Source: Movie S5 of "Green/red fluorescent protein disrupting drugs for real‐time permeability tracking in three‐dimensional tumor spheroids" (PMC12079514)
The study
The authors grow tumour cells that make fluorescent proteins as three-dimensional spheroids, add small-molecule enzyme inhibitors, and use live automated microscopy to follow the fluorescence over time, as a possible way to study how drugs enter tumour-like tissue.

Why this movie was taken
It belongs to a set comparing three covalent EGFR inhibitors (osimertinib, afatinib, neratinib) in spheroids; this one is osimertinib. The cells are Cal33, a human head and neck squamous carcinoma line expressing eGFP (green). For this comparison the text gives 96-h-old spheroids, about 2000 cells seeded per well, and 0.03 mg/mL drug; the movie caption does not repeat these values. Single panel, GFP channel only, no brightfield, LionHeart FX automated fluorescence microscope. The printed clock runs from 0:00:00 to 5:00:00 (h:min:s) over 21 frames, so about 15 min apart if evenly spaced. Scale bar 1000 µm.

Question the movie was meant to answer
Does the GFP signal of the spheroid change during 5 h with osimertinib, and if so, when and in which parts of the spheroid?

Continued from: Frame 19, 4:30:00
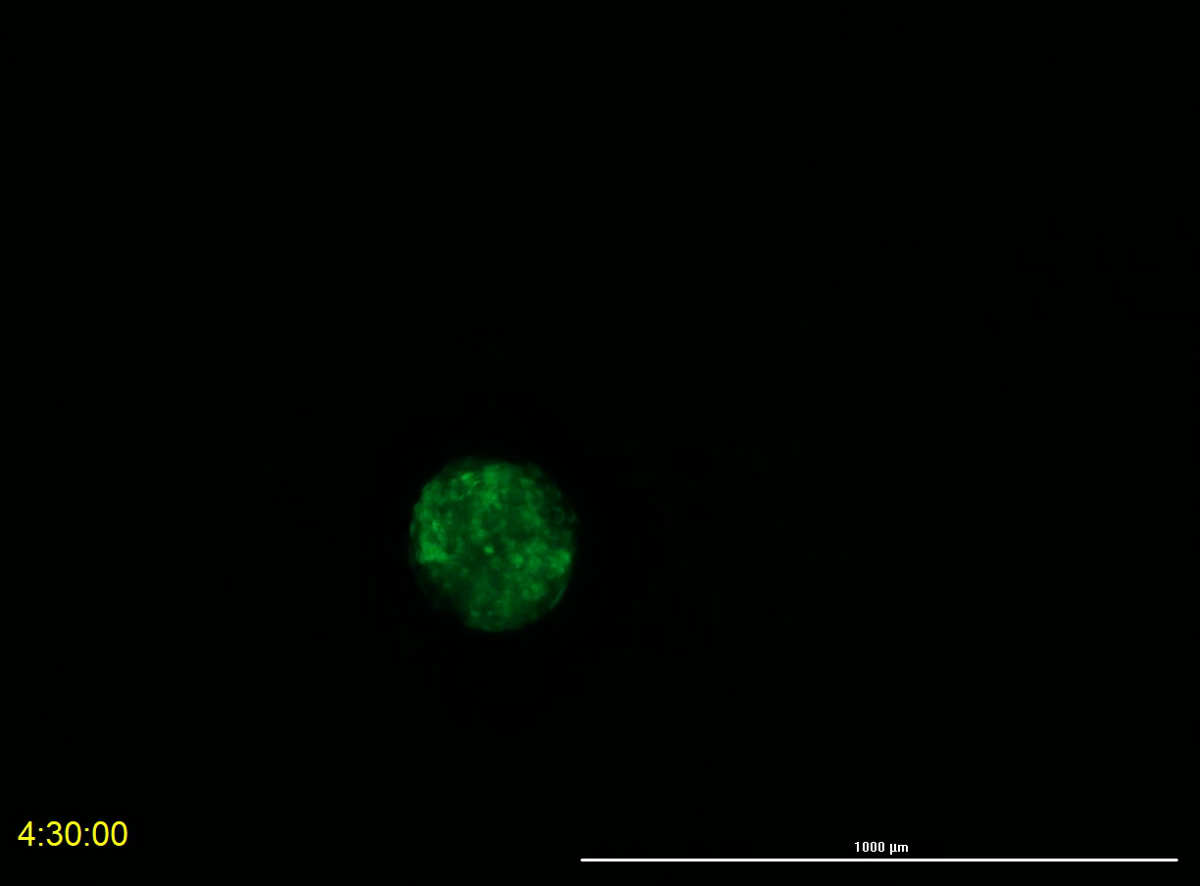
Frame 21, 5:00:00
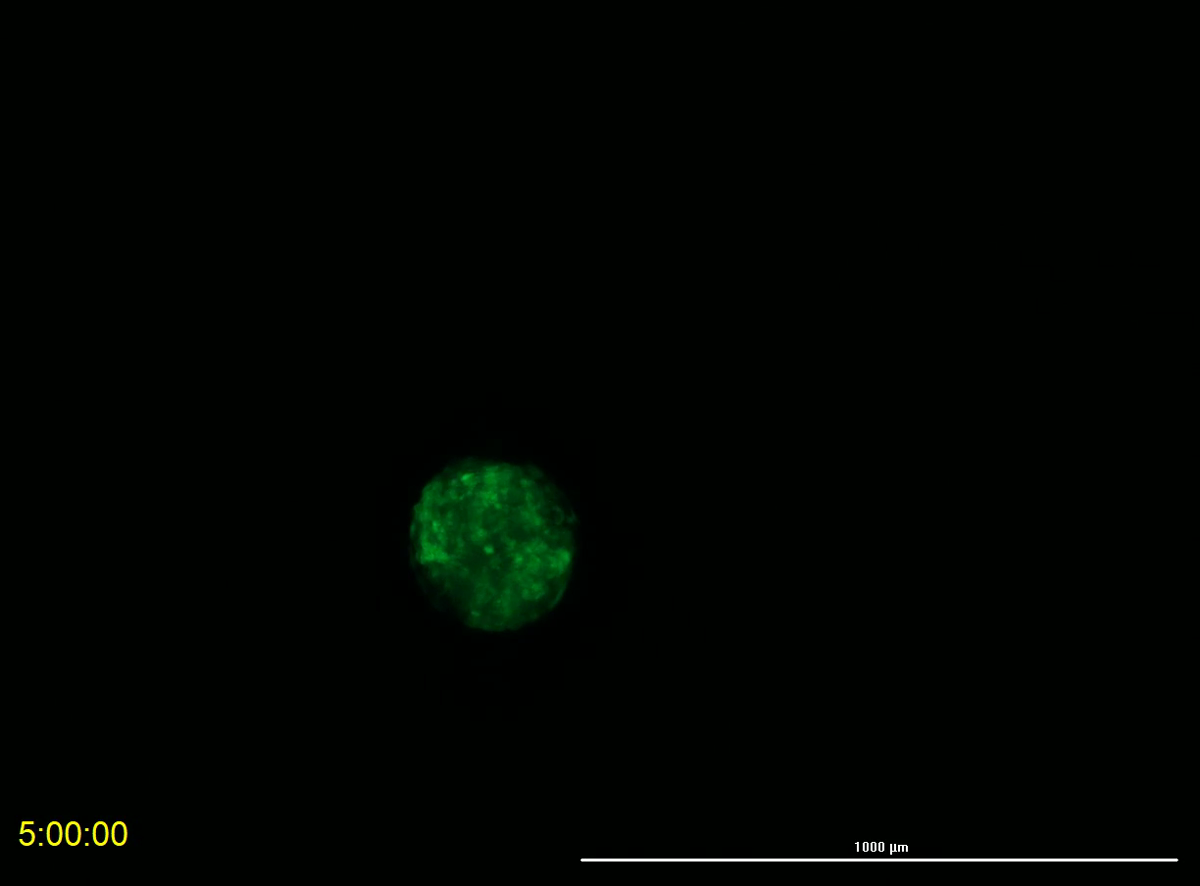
The spheroid ends the five hours still cohesive and still holding eGFP in many cells, but still losing it: the summed fluorescence falls by about another 5% in the last half hour. Several inner cells fail abruptly. On one side of the central rounded cell, one drops by about a quarter between 4:30 and 4:45; on the other side, its faint rounded neighbour and two more cells dim by 5:00, and the tissue around them darkens. The central cell and large marginal clusters stay bright, so cells are probably still leaking one by one, although the smallest fades could partly reflect focus. The ring-like edge cells remain attached and the diameter hardly changes.

Over the whole movie, swelling first dilutes the signal. eGFP itself is then lost fastest from about 0:30 to 1:30, across most of the visible spheroid, next patchily with clear losses at the margins, and finally cell by cell with a slow general decline. About 40% of the starting signal remains. No rim-to-core front appears, and relative to 0:15 the centre dims at least as much as the rim, so the dimming does not map osimertinib penetration. Linking it to the drug would need untreated spheroids and a membrane-integrity dye.

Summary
Cal33 cells adhere into a compact spheroid and hold soluble eGFP, so brightness reports how much fluorescent protein they retain, not EGFR activity. At 0:00 the spheroid is about 280 µm wide and bright throughout. It swells to about 303 µm within 15 minutes, and its dimming in that step is dilution: the summed fluorescence does not fall. True loss follows, fastest from 0:30 to 1:30, when about a third of the starting signal goes while the spheroid reaches about 310 µm. From 1:00 to 2:15 loss becomes patchy: one stretch of margin goes dark, and cells at another edge remain as faint rings. After 2:15 single cells and small groups fade, many of them abruptly within one 15-minute interval, and a slow general decline runs from 3:45 to the end without a plateau. About 40% of the signal remains at 5:00. The fluorescent outline narrows to about 280 µm, mostly because the tissue really contracts (internal landmarks draw together by about 8% after 1:00), with edge fading adding to it. The tissue stays cohesive. Membrane failure is the likeliest cause of the abrupt single-cell losses, with acidification also possible. The spheroid turns, most by about 9° between 1:15 and 1:30, so matching individual cells before about 2:00 is less secure.

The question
Partly answered. The eGFP signal clearly falls: by dilution at first (0:00 to 0:15), then most strongly from 0:30 to 1:30 across most of the visible spheroid, then unevenly (to 2:15), then slowly, by single cells and a weak general decline (to 5:00). The clearest regional losses are at the margins; large clusters near other margins and a rounded central cell stay bright. No rim-to-core front appears. The companion neratinib spheroid does show a dark rim closing on a bright core, so this kind of imaging can reveal a strong front, though overlap could hide a weak one. Whether osimertinib caused the change cannot be settled here, because no untreated or vehicle control is shown. The afatinib spheroid, filmed at the same intervals, loses only about 9% from 0:15 to 1:30, against almost 40% here, so bleaching is unlikely to be the main cause if exposures matched.

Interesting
1. The spheroid swells early, then contracts. The afatinib and neratinib spheroids also widen by 8-10% in the first 15 minutes, so that step is not specific to osimertinib; continued widening to 1:00 is not seen in those two spheroids. The size changes are clear; their causes are uncertain. Vehicle controls, osmotic controls and a myosin inhibitor would separate fluid uptake, handling effects and loss of tension.

2. Some edge cells remain as attached, ring-like ghosts (2:15 to 5:00), and the brightfield view of the same spheroid (Movie S6) shows tissue still present where the rim has gone dark. They may be permeabilised cells that lost soluble eGFP but kept some structure, or cells with large vacuoles; osimertinib causes vacuoles in glioblastoma cells by swelling the endoplasmic reticulum and mitochondria (PMC10480197). I am moderately sure of the rings, unsure of their cause. A membrane-integrity dye, a membrane-anchored fluorophore and organelle dyes would test this.

3. From 2:00 onward, cells fall in single steps at a roughly steady pace, with no matching rises, as if each fails independently. Cells may differ in tolerance, or drug exposure may be uneven. The steps are clear, but cells overlap in depth. Faster sampling with a membrane-integrity dye, light-sheet imaging and drug mapping by mass spectrometry would help.

